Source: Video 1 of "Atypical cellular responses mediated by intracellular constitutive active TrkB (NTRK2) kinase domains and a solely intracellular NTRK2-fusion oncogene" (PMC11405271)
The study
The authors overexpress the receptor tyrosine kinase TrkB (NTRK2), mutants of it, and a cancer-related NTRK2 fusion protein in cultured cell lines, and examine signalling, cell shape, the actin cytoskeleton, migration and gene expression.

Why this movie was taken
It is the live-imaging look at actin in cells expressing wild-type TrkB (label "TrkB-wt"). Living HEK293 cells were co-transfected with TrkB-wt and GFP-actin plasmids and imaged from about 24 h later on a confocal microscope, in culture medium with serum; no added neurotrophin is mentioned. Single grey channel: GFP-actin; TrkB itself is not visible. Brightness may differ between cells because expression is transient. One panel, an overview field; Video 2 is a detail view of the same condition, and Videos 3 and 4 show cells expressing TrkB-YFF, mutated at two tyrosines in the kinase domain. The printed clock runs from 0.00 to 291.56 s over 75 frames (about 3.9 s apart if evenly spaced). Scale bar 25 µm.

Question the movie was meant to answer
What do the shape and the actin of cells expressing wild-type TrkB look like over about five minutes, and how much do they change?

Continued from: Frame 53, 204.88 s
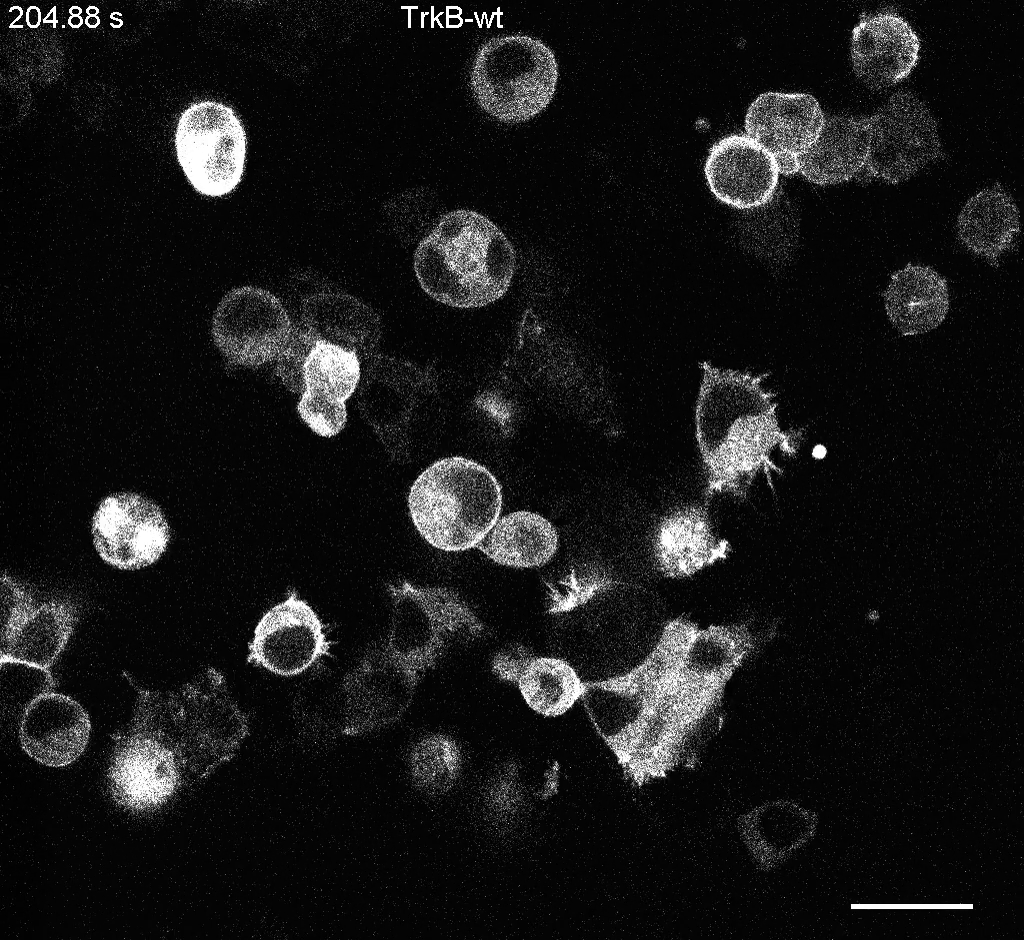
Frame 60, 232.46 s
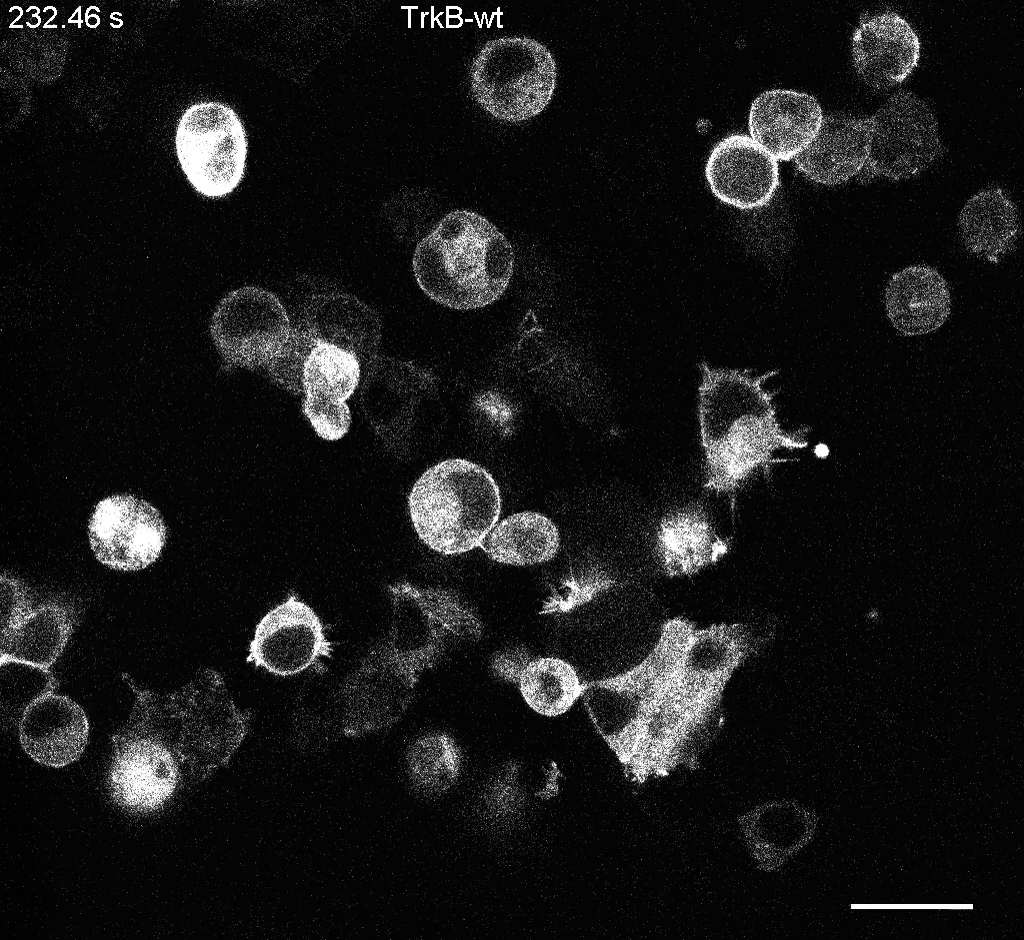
The upper-cluster cell draws in its second bleb. The lobe shrinks steadily from about 209 s and is gone by 225 s; the outer pole then loses its flatness and the whole cell rounds up by 232 s. This repeats the end of its first cycle, which supports a bleb cycle of swelling, cortex rebuilding and retraction rather than a change of focus.

The upper spread cell replaces its fan of short side and lower spikes with fewer, longer processes: a thin one reaches several micrometres out beside the thicker one near the bright particle, and a thin thread extends and swings until it meets the bright round cell below. Filopodial polymerisation and bundling fit this, although filaments entering the optical section could contribute. The actin tuft swings sideways and refans, while the compact angular cell's flank spikes regroup into short clusters.

The isolated, brightly labelled round cell nearly stops, moving under a micrometre, so its movement is intermittent. In the small pair, the lower cell shifts about a micrometre into line with its partner.

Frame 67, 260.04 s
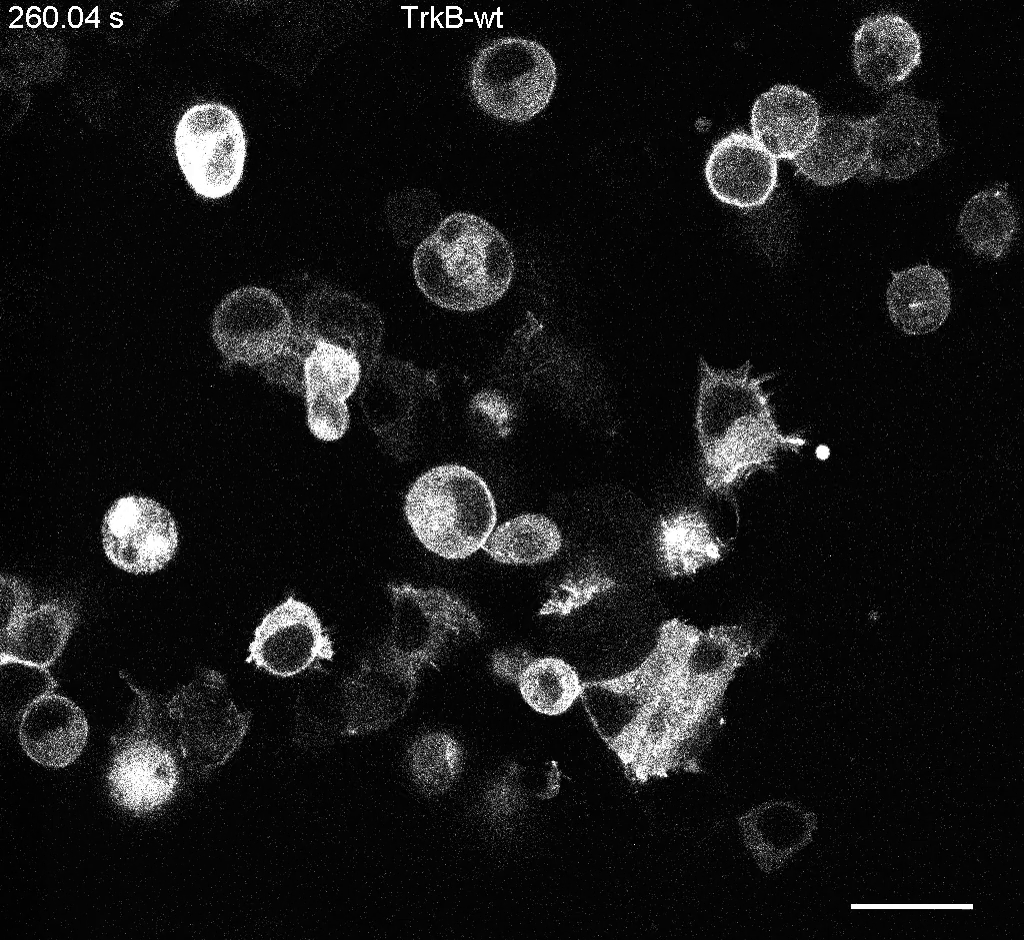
The upper-cluster cell again yields at its outer pole, which rises by about a micrometre into a rounded cap while the free flank draws in slightly. As after its first bleb, the bulge follows at the pole opposite the retracted lobe, so the weak part of its cortex seems to alternate.

Loosely held cells move. The isolated, brightly labelled round cell travels about 2.6 µm in stages without a leading protrusion, which fits an intermittently slipping attachment. The large central round cell shifts about 1.3 µm away from its smaller neighbour, yet their narrow contact persists, so an adhesion or membrane link probably holds them together.

The upper spread cell loses its thin side process but keeps a shorter, thicker one, by retraction or by leaving the optical section. The long thread below it, straight earlier, ends bowed while still meeting the bright round cell; it may have gone slack as pull on it eased. The compact angular cell's fanned spikes merge into blunter points, and the tuft's prongs draw closer together, consistent with bundling or partial retraction.

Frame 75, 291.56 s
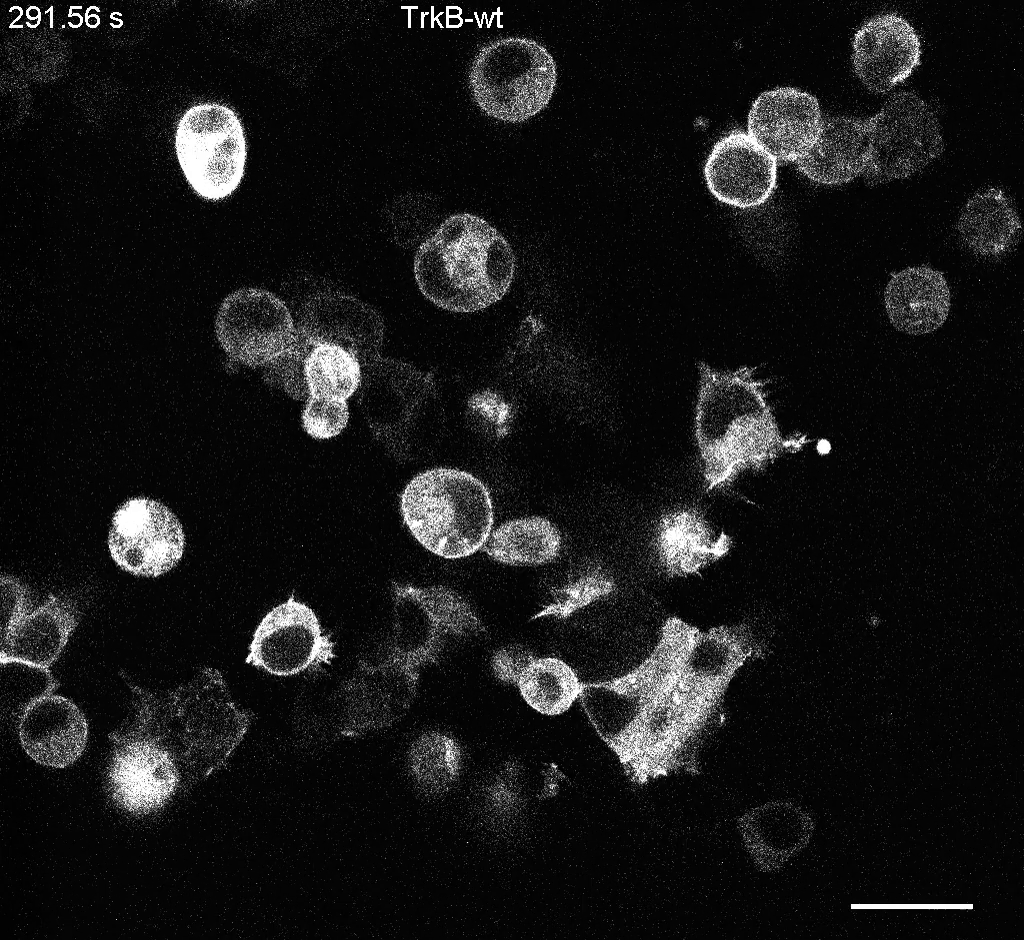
The bowed thread between the upper spread cell and the bright round cell breaks contact at about 268 s. It shortens to a stub on the spread cell within 4–8 s, then reappears as a thin process swinging sideways and still attached there at the end. Release at the round cell with recoil toward the spread cell fits this best; the round cell's compact, actin-rich knob was present before the thread let go.

The upper-cluster cell's outer cap peaks near 268 s and then sinks by almost a micrometre, with no third lobe at the opposite end by the close. The spread cell's thick side process thins and splits, the tuft draws out a longer tip, and the compact angular cell re-forms a narrow apical spike. The isolated round cell moves about 1.5 µm, mostly early; the large central cell tilts slightly but keeps its contact.

Over five minutes, most rounded bodies are stable, one rounded cell blebs repeatedly, and edge actin remodels rapidly. Whether TrkB activity causes any of this needs untransfected and YFF comparisons.

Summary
These HEK293 cells express TrkB, which in other work signals to actin through PI3K, PLCγ and Rho GTPases. Here only GFP-actin is visible. Many cells are rounded with a smooth cortical actin rim, while a minority are spread or angular. Most keep that form from 0 to 291.56 s, without clear spreading or collapse.

One rounded cell in the upper cluster blebs repeatedly. Lobes about 5 µm across leave the same end from 43 to about 91 s and from 169 to about 225 s. At first the old cortical rim still crosses the base of the lobe; later a rim surrounds the lobe and it is drawn in. Between blebs the opposite pole bulges, near 126–142 s and again near 268 s.

Thin edge structures remodel within seconds. The upper spread cell gains a long lower spike by 86.68 s, folds its side process down at 146 s, and sends a thread to the bright round cell by 232 s that lets go at about 268 s. The compact angular cell forms a narrow apical spike by 204.88 s, and the tuft repeatedly fans and regroups. Polymerisation, retraction and bundling could drive this, although small focus changes mimic some of it. The isolated round cell rocks back and forth around its start until about 181 s, then moves away, ending about 6 µm off without a visible leading protrusion.

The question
Cells under the TrkB-wt label are mostly rounded with cortical actin; some are spread with short spikes, and one broad group carries fibrous actin. Over five minutes most bodies change little, one rounded cell blebs, and spikes, tufts and loosely held cells change visibly. Comparing 0 with 291.56 s shows the stable bodies but hides the blebs, best seen at 51–83 and 181–209 s; 86.68, 157.60 and 204.88 s show the edge changes. The movie answers the descriptive question well for shape and partly for actin, because cortical turnover is unmeasured. In the companion overview of TrkB-YFF cells, most labelled cells are spread and rich in filopodia, which agrees with a role for kinase activity in rounding. It does not prove one: each condition is a single field, receptor level is unseen, and there are no untransfected cells.

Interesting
First, the blebbing cell starts its two lobes about 126 s apart and bulges at the opposite pole in between, while its rim-bright neighbour changes in sectioned size by only a few per cent. Contractile tension alternating between poles could do this, perhaps with a weak site beside the cell contacts. Blebbing is clear; the oscillation rests on two cycles in one cell. Myosin and membrane markers, with and without a myosin or ROCK inhibitor, would test it.

Second, a rounded cell holds a straight actin-rich bar about 5.5 µm long at 0 s, which appears shorter near 190 s, long again near 213 s and about 3 µm at the end. Such reversals suggest tilting through the section rather than steady disassembly. It could be an actin rod, a bundle or a membrane fold. Cofilin and membrane labels in z-stacks would separate these.

Third, the large central cell shifts about 2.6 µm, mostly in the last minute, yet keeps its narrow contact with its smaller neighbour, which ends more elongated. A load-bearing adhesion or an unfinished division bridge could do this. Confidence is moderate for attachment, low for its type. Cadherin and midbody markers, or laser cutting, would test it.

